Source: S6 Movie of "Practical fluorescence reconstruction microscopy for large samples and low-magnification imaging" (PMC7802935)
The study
The authors train a convolutional neural network (U-Net) on matched transmitted-light and fluorescence images of cultured cells. The network then predicts, from a transmitted-light image alone, what the fluorescence would look like. They test how useful the predictions are for everyday cell analyses.

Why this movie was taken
It tests nuclear prediction over time, including for statistically rarer events. The cells are live human umbilical vein endothelial cells (HUVEC; the line stably expresses VE-cadherin:mCitrine, not shown here), with nuclei stained with a Hoechst 33342 dye, imaged at 20x. The caption lists three panels, but the file shows four. From left to right they appear to be: the DIC image (input to the network), real nuclear stain (green), network prediction (red, not a real stain), and overlay (yellow where green and red coincide). There are 4 frames, 20 min apart; the printed clock (read as h:min) runs from 00:00 to 01:00. Scale bar 30 µm.

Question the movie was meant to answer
How do the predicted nuclei compare with the really stained nuclei, in position, shape and number, from frame to frame?

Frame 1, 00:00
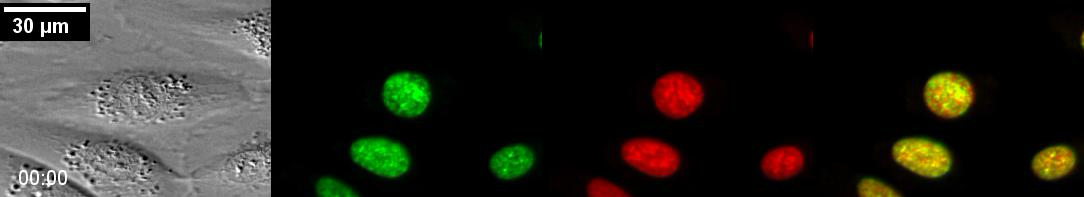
These are human umbilical vein endothelial cells, which form the thin lining of a vessel and in culture spread into a flat sheet. The thickest part of each cell holds the nucleus, with organelles and vesicles crowded around it. Hoechst binds the minor groove of DNA, favouring AT-rich stretches, so it reports where chromatin lies and how densely it is packed. DIC responds instead to gradients in optical path, so the network must infer DNA from the relief of the nucleus and its granular surroundings. The test is whether that inference holds as nuclei move, deform or perhaps divide.

At the start the cells are well spread, with smooth, thin margins and refractile granules clustered around their centres. Three whole nuclei and parts of others at the edges have intact, smooth outlines, so none shows separated chromosomes. The central nucleus is rounder than its oval neighbours and its chromatin looks coarsely speckled; it could be approaching division, but ordinary heterochromatin would also give speckles, and one frame cannot decide.

The prediction finds every stained nucleus, with closely matching position and outline. Within them, patches where real stain or prediction dominates show that fine chromatin texture is reproduced less faithfully than shape.

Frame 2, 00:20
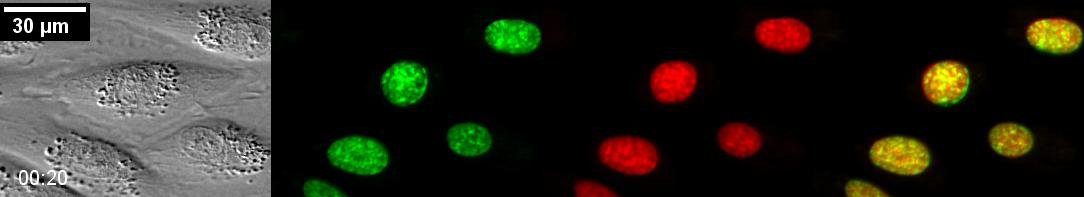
The endothelial cells are crawling within the sheet, each carrying its nucleus along. The right-hand cell's nucleus moves roughly 18 µm in 20 minutes, and the upper-right neighbour, formerly cut off by the edge, travels about 20 µm and brings its whole nucleus into view. Both head the same general way, while the central nucleus shifts only about 4 µm. Debris in the companion wide view of this same culture stays put, so this is cell movement and not stage drift. Probably actin-driven protrusion and myosin contraction move the cells, with VE-cadherin junctions helping neighbours coordinate, though neither is visible here.

The central nucleus remains round and still has the most unevenly packed chromatin, with clumps now lining part of its rim. Early chromosome condensation would look like this, but the Hoechst texture sharpens by a similar amount in neighbouring interphase nuclei, so focus could account for the change. With an intact outline and a spread cell, commitment to division is not shown.

The prediction follows every nucleus, including the newcomer. It smooths the central clumps, and its outline for that nucleus has the right area but lies about 1 µm off, leaving a rim of DNA stain uncovered: number and size are captured better than chromatin state.

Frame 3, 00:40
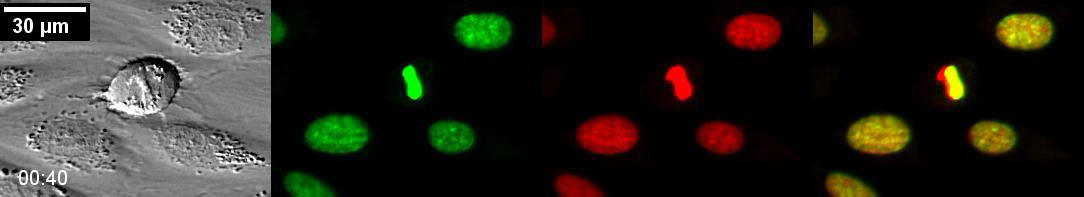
The central endothelial cell has entered mitosis, settling the doubt left by the earlier notes: its clumped chromatin was probably prophase. Its round nucleus has given way to one intensely Hoechst-bright bar, about 12 µm long and 5 µm wide, most likely a metaphase plate seen edge-on, although late prometaphase is possible. The nuclear envelope must have broken down and spindle microtubules gathered the chromosomes between frames. The body has drawn in to a steep-sided oval, leaving a short tail on one side; in other cells, weakened adhesions, cortical actomyosin and osmotic pressure drive such rounding, making room for the spindle. The plate lies across the oval's long axis, so division would probably run along it.

Neighbours stay spread and interphase, and several nuclei keep moving, by roughly 6–11 µm.

The prediction still counts one chromatin mass and recognises its compaction, but makes it too broad, adding a lobe without DNA stain. The mitotic cell's strong relief probably misleads it, while interphase nuclei match well.

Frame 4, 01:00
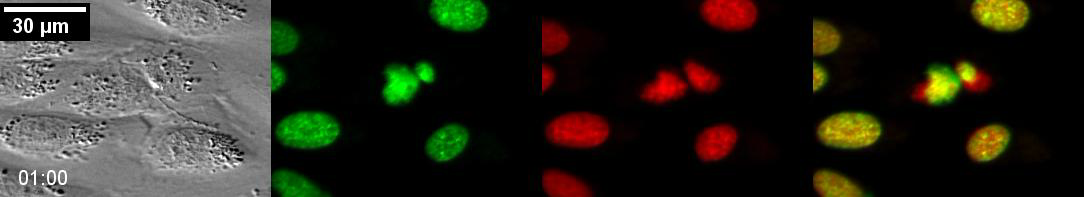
The mitotic endothelial cell has left metaphase and is finishing division, its single chromosome plate now replaced by two touching Hoechst masses about 10 µm apart. They separated roughly across the old plate, as expected if spindle microtubules pulled sister chromatids apart; anaphase itself fell between frames. The rounded body has flattened into two granular territories with a sharp ridge between them, probably the new cell boundary, so cytokinesis and respreading seem well under way, although abscission cannot be judged.

The masses are strikingly unequal: one is large and lobed, the other small, with only about a fifth of the Hoechst signal. Together they hold nearly the prophase total, so little DNA signal is missing overall. A daughter nucleus merely turned on edge should look brighter, not poorer in signal, and it does not. Chromosome missegregation is plausible, but a tilted division axis could lay part of one set over the other, and focus may matter. Lobed outlines are common as envelopes re-form around clustered chromosomes.

Neighbouring nuclei move up to about 11 µm in differing directions, and another enters at the left edge. The prediction gets the count right, but draws the daughters more equal and farther apart, so it would hide this possible segregation error.

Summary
Endothelial cells form a thin, motile sheet that renews itself by division, and here both activities proceed together. At 00:00 every whole nucleus is in interphase or not yet clearly dividing. The round central nucleus has the most unevenly packed chromatin at 00:00 and 00:20, which the later frames suggest was probably prophase by 00:20, although its texture sharpened no more than its neighbours' did. At 00:40 the cell has rounded up and its DNA forms one dense bar, most likely a metaphase plate. This implies that the envelope had broken down and a spindle had aligned the chromosomes, although neither is labelled. By 01:00 two DNA masses lie either side of the old plate and the cell has largely respread, with a probable new boundary between two territories. Alignment, separation and much of the respreading therefore fit within about 40 minutes of the last intact nucleus, with anaphase falling between frames. Meanwhile the neighbours stay spread and crawl, moving their nuclei by up to about 20 µm per interval, so the sheet keeps rearranging around the dividing cell. The companion wide view of the same culture shows fixed debris and no comparable stage drift.

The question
The movie answers this partly. For interphase nuclei, the prediction matches real Hoechst closely in number, position (within about 1 µm) and outline in all four frames, including nuclei entering the field, but fine chromatin texture is less faithful (00:00, 00:20). For the single division, the count is right at each stage, one mass at 00:40 and two at 01:00, but shape and position suffer. The predicted plate is about a quarter larger in area, with an extra lobe. The predicted daughters are more equal and lie roughly 14 µm apart, against about 10 µm in the stain. In the companion wide view, nearly all of roughly 390 nuclei per frame have a predicted partner. One mitosis sampled every 20 minutes shows that rare events can be detected, but cannot give an error rate, and anaphase is untested.

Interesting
First, the daughter DNA masses are strikingly unequal at 01:00, sharing the Hoechst signal about 4 to 1 while together nearly matching the prophase nucleus. Turning one nucleus on edge should not remove its signal, at least in widefield imaging. Missegregation is possible; light causes chromosome bridges with a related dye, SiR-Hoechst [PMC10509460]. A tilted division axis that overlays the two sets is an alternative; in epithelial cells such tilt is usually corrected within about 20 minutes of anaphase [PMC7614879]. I am unsure; z-stacks with integrated DNA intensity, centromere labelling and a low-light, dye-free histone reporter control would tell.

Second, the stained masses sit nearer the new boundary than the centres of the DIC territories, and the small one lies almost against it. Chromatin might be lagging or bridged, or the network may place nuclei near territory centres. The two predicted masses are displaced in opposite directions, so misregistration does not explain it, and moving neighbours match too closely for a long delay between exposures. I have low confidence in any one reading; minute-scale imaging and staining for ultrafine bridges would separate them.

Third, the cell divides roughly along its earlier long axis and keeps a short tail and fine fibres at its margin while rounded. Retained adhesions may preserve a memory of interphase shape that orients the spindle, as retraction fibres are thought to do in other cultured cells [PMC7614879, PMC4910015]. This is plausible, but from one cell; micropatterned substrates, with and without disrupted adhesion or cortical LGN/NuMA, would test it.

